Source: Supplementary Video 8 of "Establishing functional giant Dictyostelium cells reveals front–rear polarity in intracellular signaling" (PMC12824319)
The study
The authors enlarge cells of the social amoeba Dictyostelium discoideum by partly blocking cell division (10 µM blebbistatin plus shaking culture), giving multinucleated giant cells, and use them to image signalling inside single living cells.

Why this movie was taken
A glass needle on a micromanipulator delivers 10 µM cAMP, the cells' chemoattractant, at one place. The black asterisk near the centre is most likely the added needle-tip marker. AX2 (wild-type) cells express Flamindo2-RFP: Flamindo2 dims when cytosolic cAMP rises, while the RFP does not respond to cAMP. Colours show the RFP/Flamindo2 ratio, which rises with cAMP; no colour key is shown, so which colours mean high cAMP is unsure. Giant and smaller cells share the single field, on a white background. Imaging began about 8 h after starvation: confocal, 40× objective, every 5 s, printed clock 0 to 185 s. Scale bar probably 50 µm (from the matching figure).

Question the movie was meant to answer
When cAMP is applied locally, how does the cAMP signal inside giant cells change over space and time, and how do the cells move?

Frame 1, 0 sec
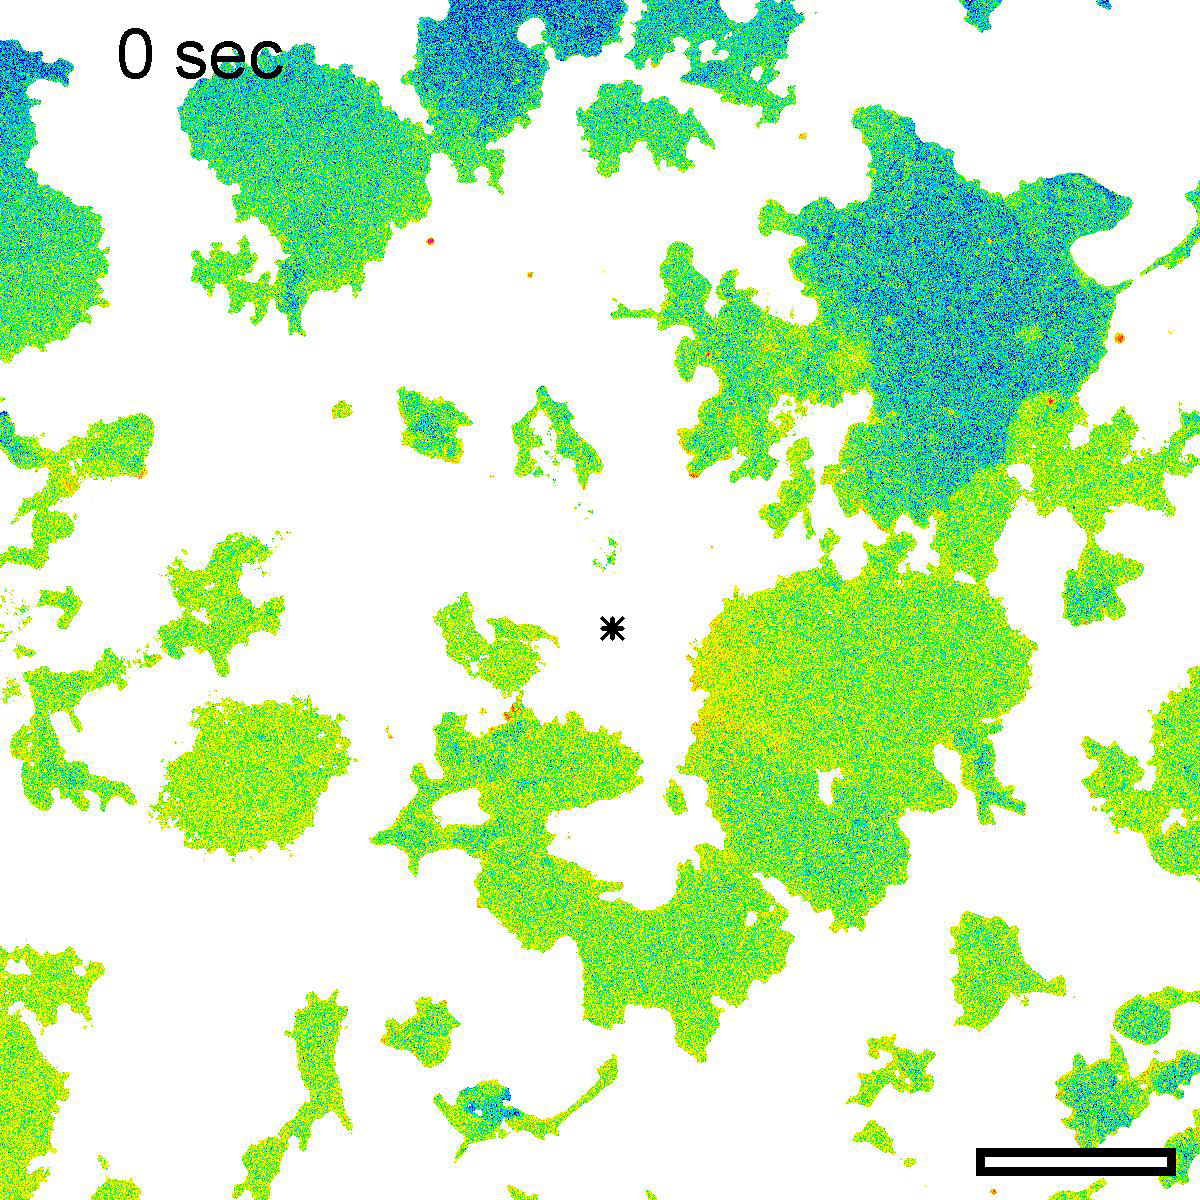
These are starved AX2 Dictyostelium amoebae, about 8 h into development, when cells signal to one another with cAMP. From other work, extracellular cAMP binds the receptor cAR1 and acts through a G protein to switch on adenylyl cyclase. The new cAMP rises inside the cell and is partly secreted, relaying the signal; adaptation and phosphodiesterases then end the pulse. The same receptors direct actin assembly toward the source, steering the cell. In an ordinary cell about 10 µm across, cytosolic cAMP would diffuse through within about a second. The multinucleated giants, here up to roughly 100 µm if the bar is 50 µm, are large enough to show whether a local stimulus raises cAMP locally, as a travelling wave, or everywhere at once.

At 0 s the giants lie flat among smaller, lobed cells, with no common orientation toward the needle. Cytosolic cAMP may already be uneven: the giant beside the needle has a distinct ratio along its needle-facing margin, and the large giant beyond it sits toward the opposite end of the scale. The margin could be an early response, but its direction is uncertain without a key. The distant giants also differ in ratio, which could reflect spontaneous signalling, sensor expression or uneven illumination, so one frame cannot establish a true resting baseline.

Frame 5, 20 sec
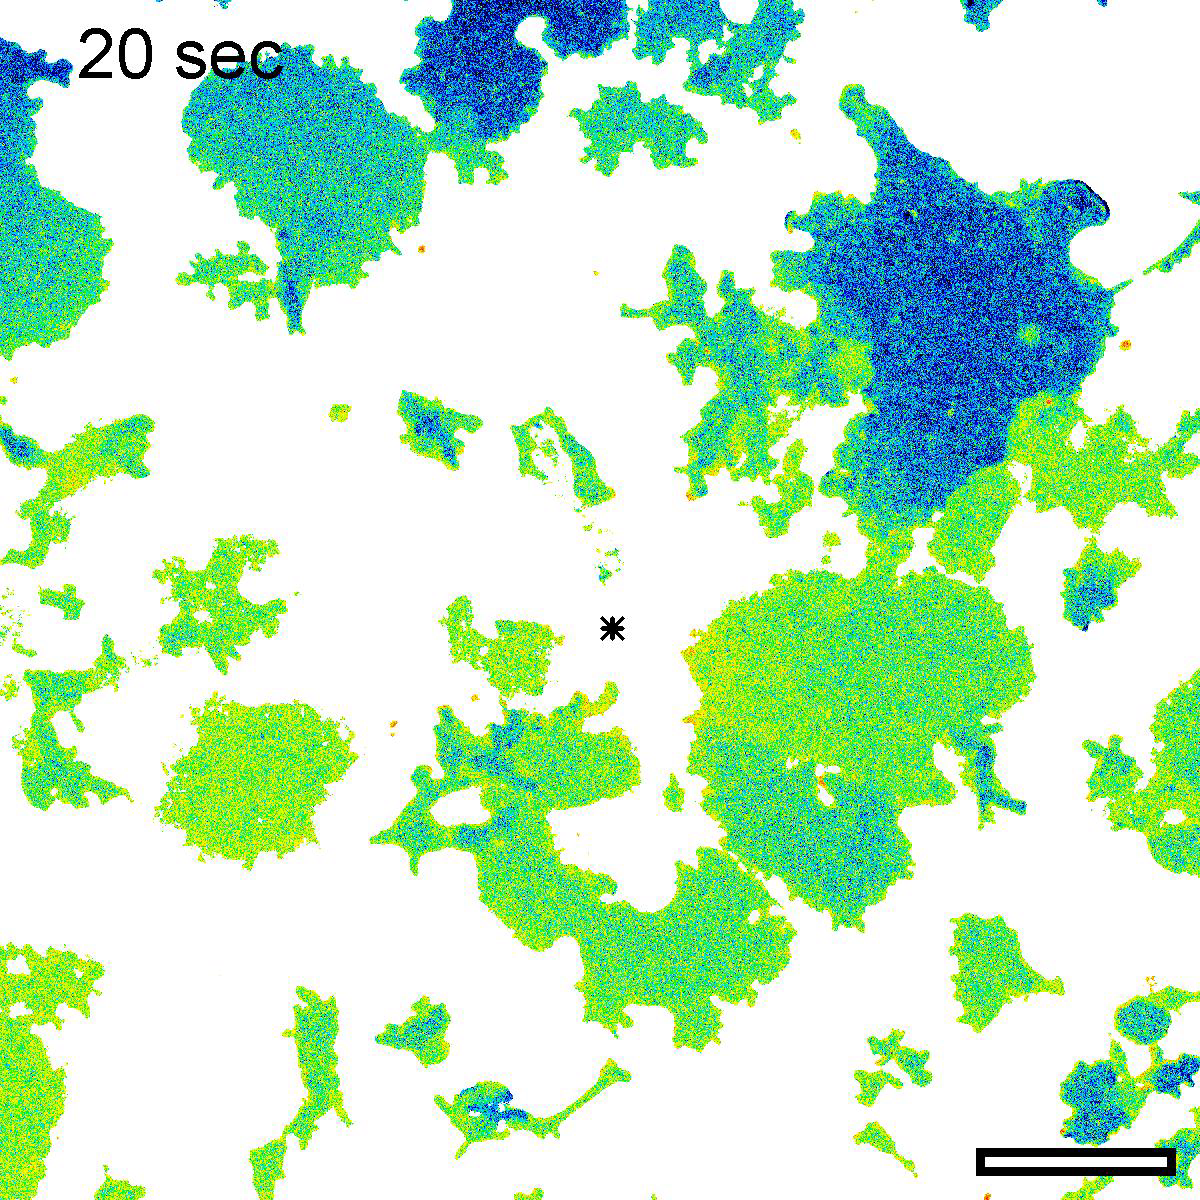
The large giant beyond the needle changes its cytosolic cAMP level as one body: its ratio shifts progressively from 0 to 20 s across nearly the whole cell by a similar amount, with no clear front travelling away from the needle side. Its needle-facing end keeps a modest offset from the core throughout. Smaller cells touching it keep a different ratio up to a sharp border, so contact does not appear to share cytoplasm. The nearest of the distant giants drifts the same way about as far and others less, while the rounded giant on the other side of the needle barely changes.

If the scale follows the usual low-to-high order, this is a fall in cAMP, perhaps the end of a spontaneous pulse as phosphodiesterases outpace synthesis; unequal bleaching could add to the shared drift. The needle-beside giant keeps its distinct margin, but it drifts slightly too and that zone does not spread inward, so a growing local response is not yet evident. Nearby, a cell extends a new protrusion toward the needle from about 10 s, probably actin-driven chemotaxis, though one protrusion could be random.

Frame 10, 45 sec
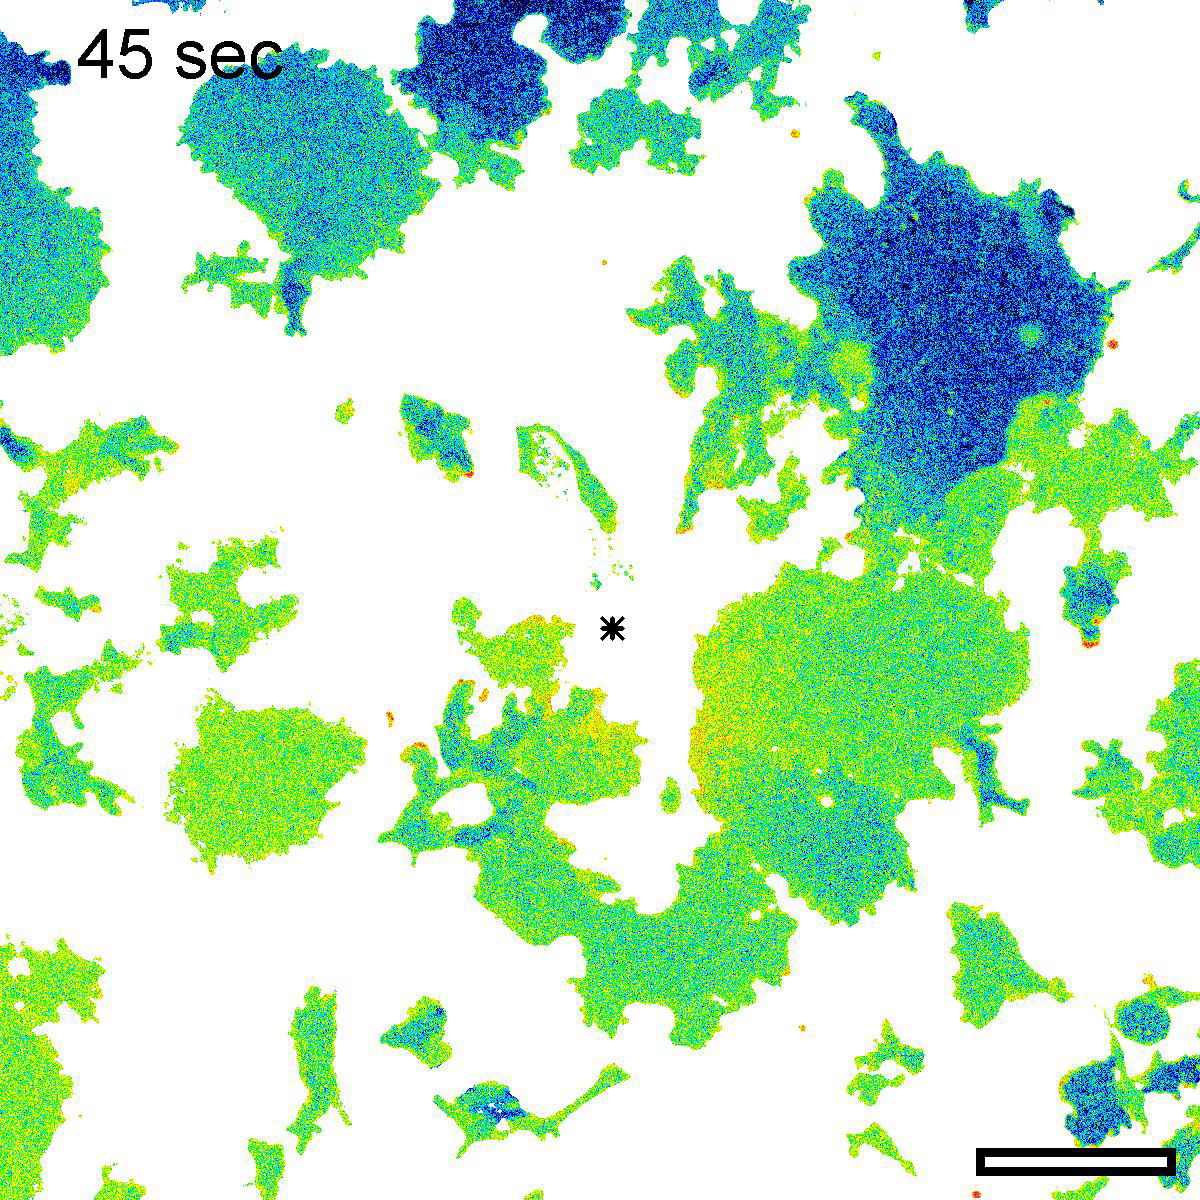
The cells closest to the needle now show a local change in cytosolic cAMP. In the needle-beside giant, the distinct zone strengthens along the needle-facing margin and reaches about 20 µm inward (if the bar is 50 µm), while its far side stays nearly unchanged. The needle-facing part of the neighbouring cell shifts the same way, mostly after about 30 s. The large giant follows only at its tip: from about 40 s its needle-facing end turns back in the direction of the near cells, while its core, still drifting the other way, levels off. Shared bleaching cannot easily explain opposite changes.

On the usual low-to-high scale, this is a modest cAMP rise, probably from receptor-driven adenylyl cyclase on the exposed sides. A gradient lasting tens of seconds implies continued local synthesis, with breakdown limiting its spread, though uneven cell thickness could contribute.

The branched cell between the needle and the large giant sends a thin process nearly 10 µm closer to the needle in this interval, consistent with chemotaxis. The large giant pushes its near tip a few micrometres toward the needle and withdraws its far lobes by more, a first hint of orientation.

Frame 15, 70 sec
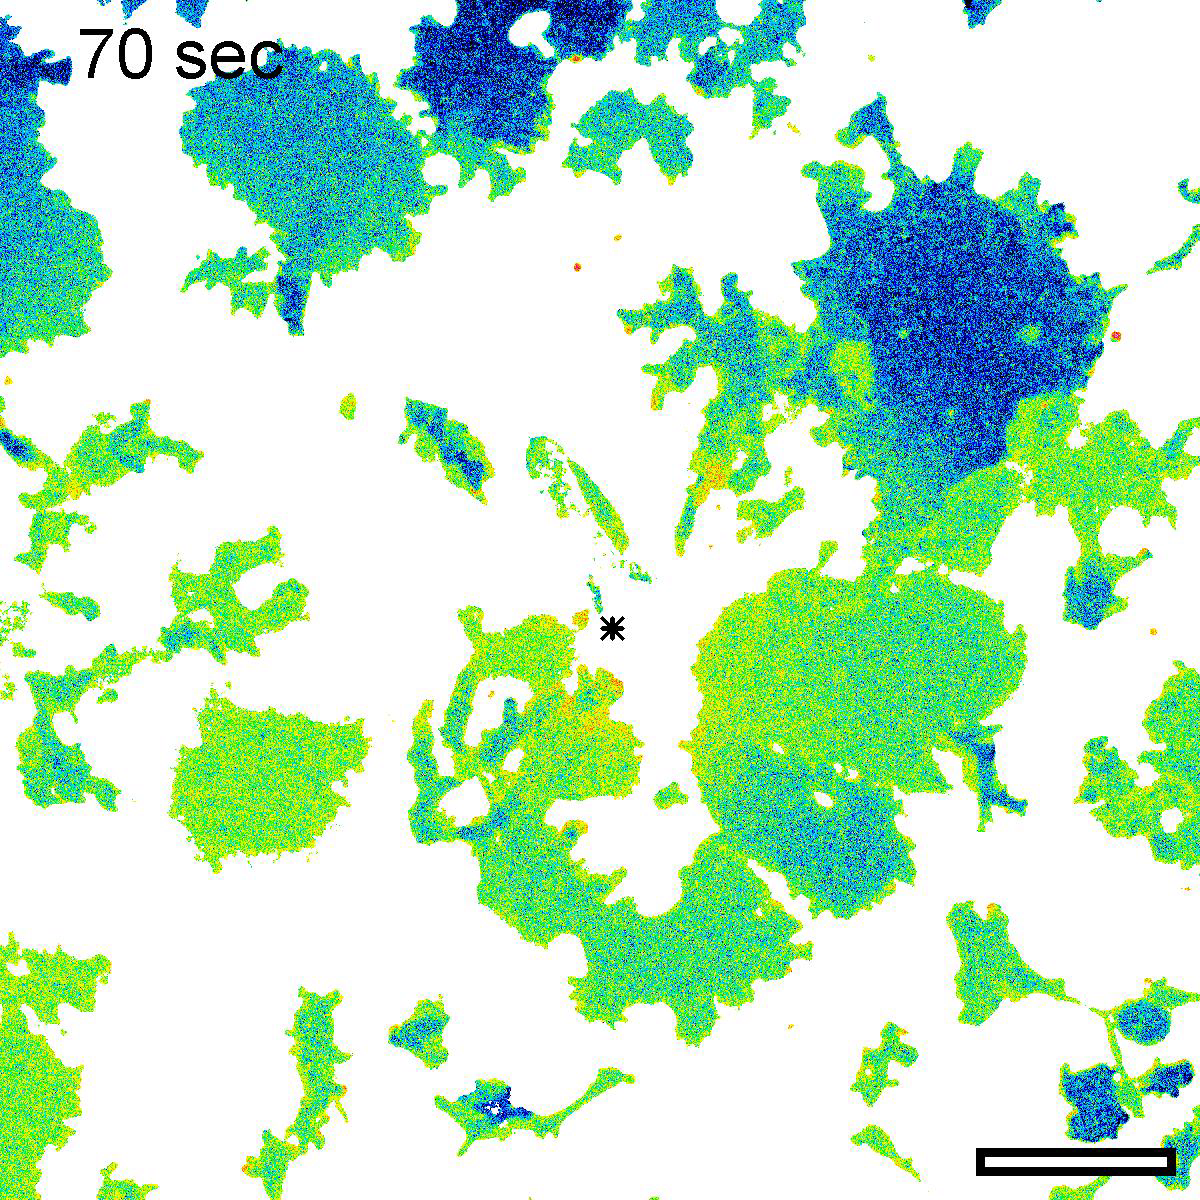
The large giant beyond the needle now builds up the internal cAMP gradient that opened at its needle-facing end. That end shifts, with a brief pause near 60 to 65 s, toward the ratio of the cells near the source, and by 70 s the change grades inward while the main body stays near its earlier level. On the usual low-to-high scale, cAMP is rising first on the exposed side, probably because receptors there drive adenylyl cyclase while phosphodiesterases and distance limit the spread. That contrasts with its earlier whole-cell drift. Thin lobes on its far side also show a slightly raised ratio, so thinning or sensor distribution may contribute at the edges.

In the needle-beside giant, the sharp margin zone softens into a shallower gradient, consistent with cAMP diffusing inward as local synthesis eases, perhaps through adaptation. The giant abutting its lower side does not follow.

Several smaller cells extend toward the needle, and the branched cell's thin process lengthens, strengthening the case for chemotaxis. The large giant draws its near tip back and keeps small lobes along its slightly withdrawn far margin, so its cAMP asymmetry has not yet become directed movement.

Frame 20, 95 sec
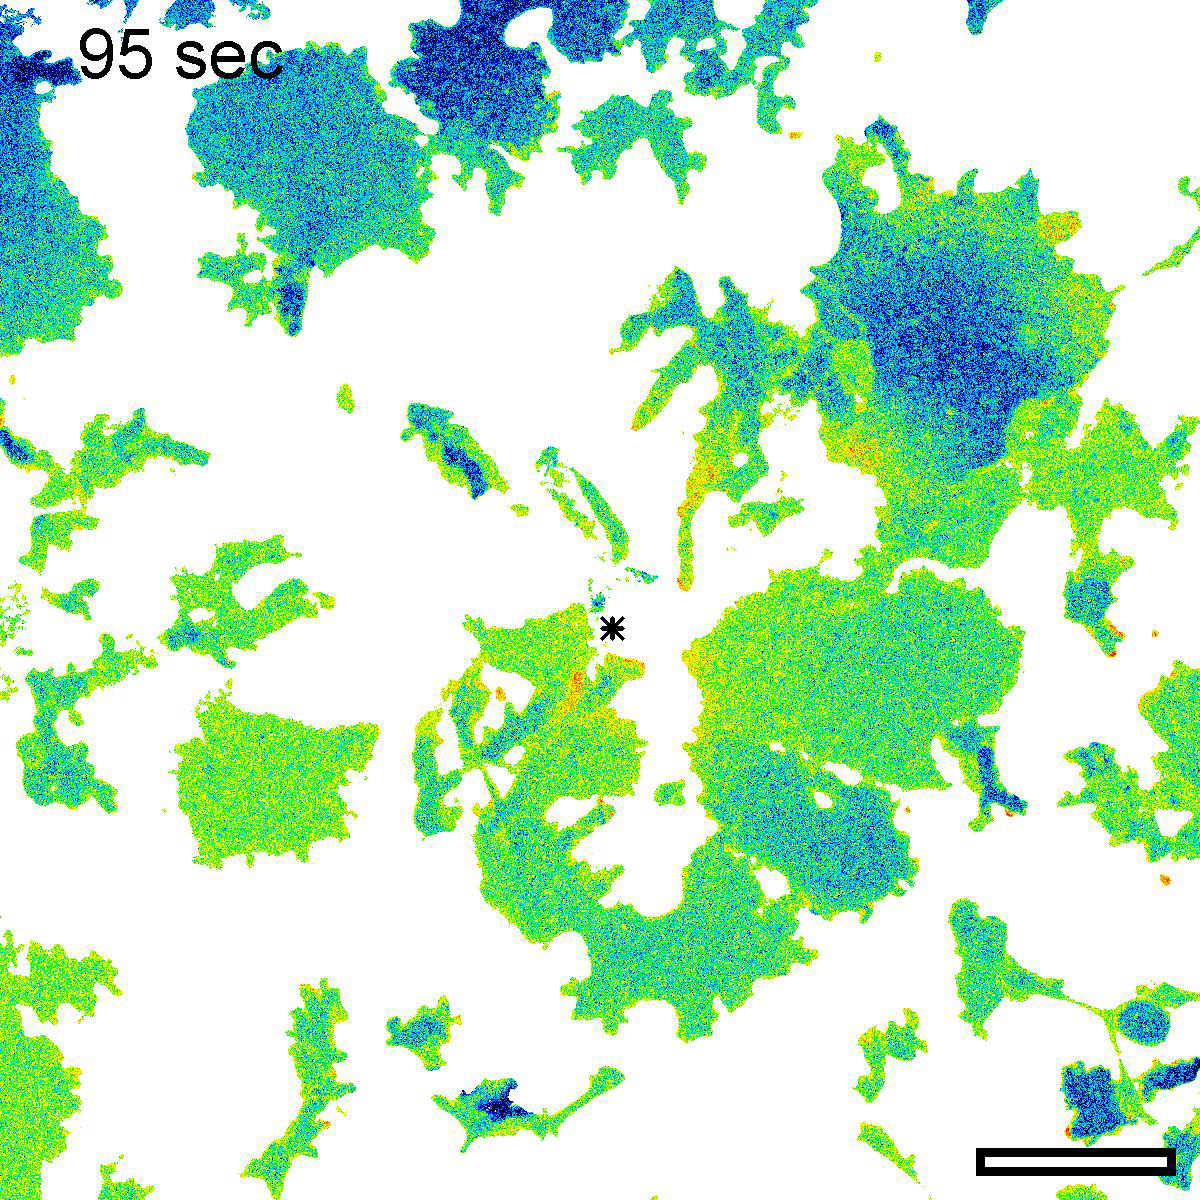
The large giant now raises cytosolic cAMP from its margins inward (taking the usual low-to-high scale). Its needle-facing end leads and keeps climbing, and the far margin follows about 30 s behind, starting near 75 s and matching much of the needle side by 95 s. The core changes little until about 85 s, leaving a shrinking low centre. The far-side rise now spreads well inside the lobes, so edge thinning alone cannot explain it, and no single wave has crossed the cell from the needle.

Extracellular cAMP should diffuse past this cell within tens of seconds, so exposed membrane all round the edge probably activates adenylyl cyclase, and secreted cAMP may recruit more of it. Diffusion through so wide a cell, opposed by phosphodiesterases, would delay the core. The distant giants show no comparable rise, which argues against an imaging drift.

The needle-beside giant holds its shallow gradient. Lobed cells beside the needle reach its tip, and the branched cell extends its high-ratio process further toward it, so several cells are converging on the source while the large giant still does not translocate.

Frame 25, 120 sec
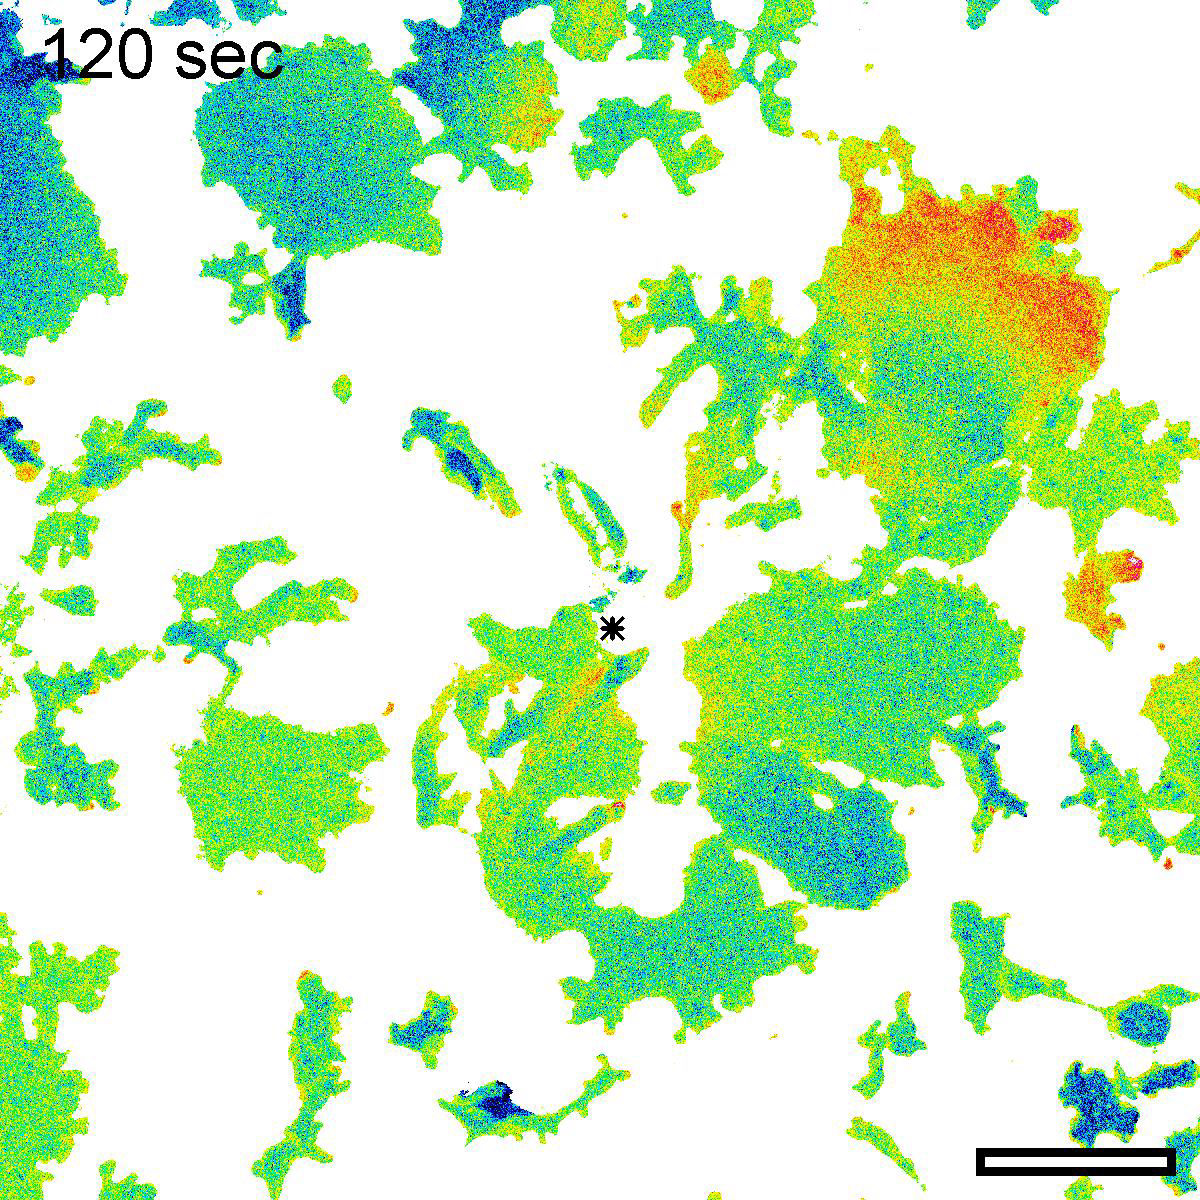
The large giant now mounts its strongest cAMP rise on the side farthest from the needle (usual low-to-high scale). Two zones on its far margin, already raised at 95 s, overtake the needle-facing end by about 100 to 105 s, merge, and spread inward until the low core is nearly erased by 120 s, while the needle-facing flank rises only slightly. The far side now exceeds even the cells beside the source, so this looks like self-amplifying relay: secreted cAMP re-exciting receptors and adenylyl cyclase. In polarized cells adenylyl cyclase A is enriched at the rear [PMC5445419], so a rear-biased enzyme pool could explain the stronger far side, but nothing here reports the enzyme. The gradient probably persists because local synthesis outruns diffusion and phosphodiesterase breakdown.

Other cells join in. A small cell beyond the giant's flank switches from low to high between about 105 and 115 s, and a distant giant rises from the margin facing the large giant, spreading inward. The large giant may have triggered them, but a natural wave from outside the field could explain both.

The needle-beside giant barely changes, perhaps through adaptation. The large giant's outline hardly moves, so its stronger signal has not yet brought migration.

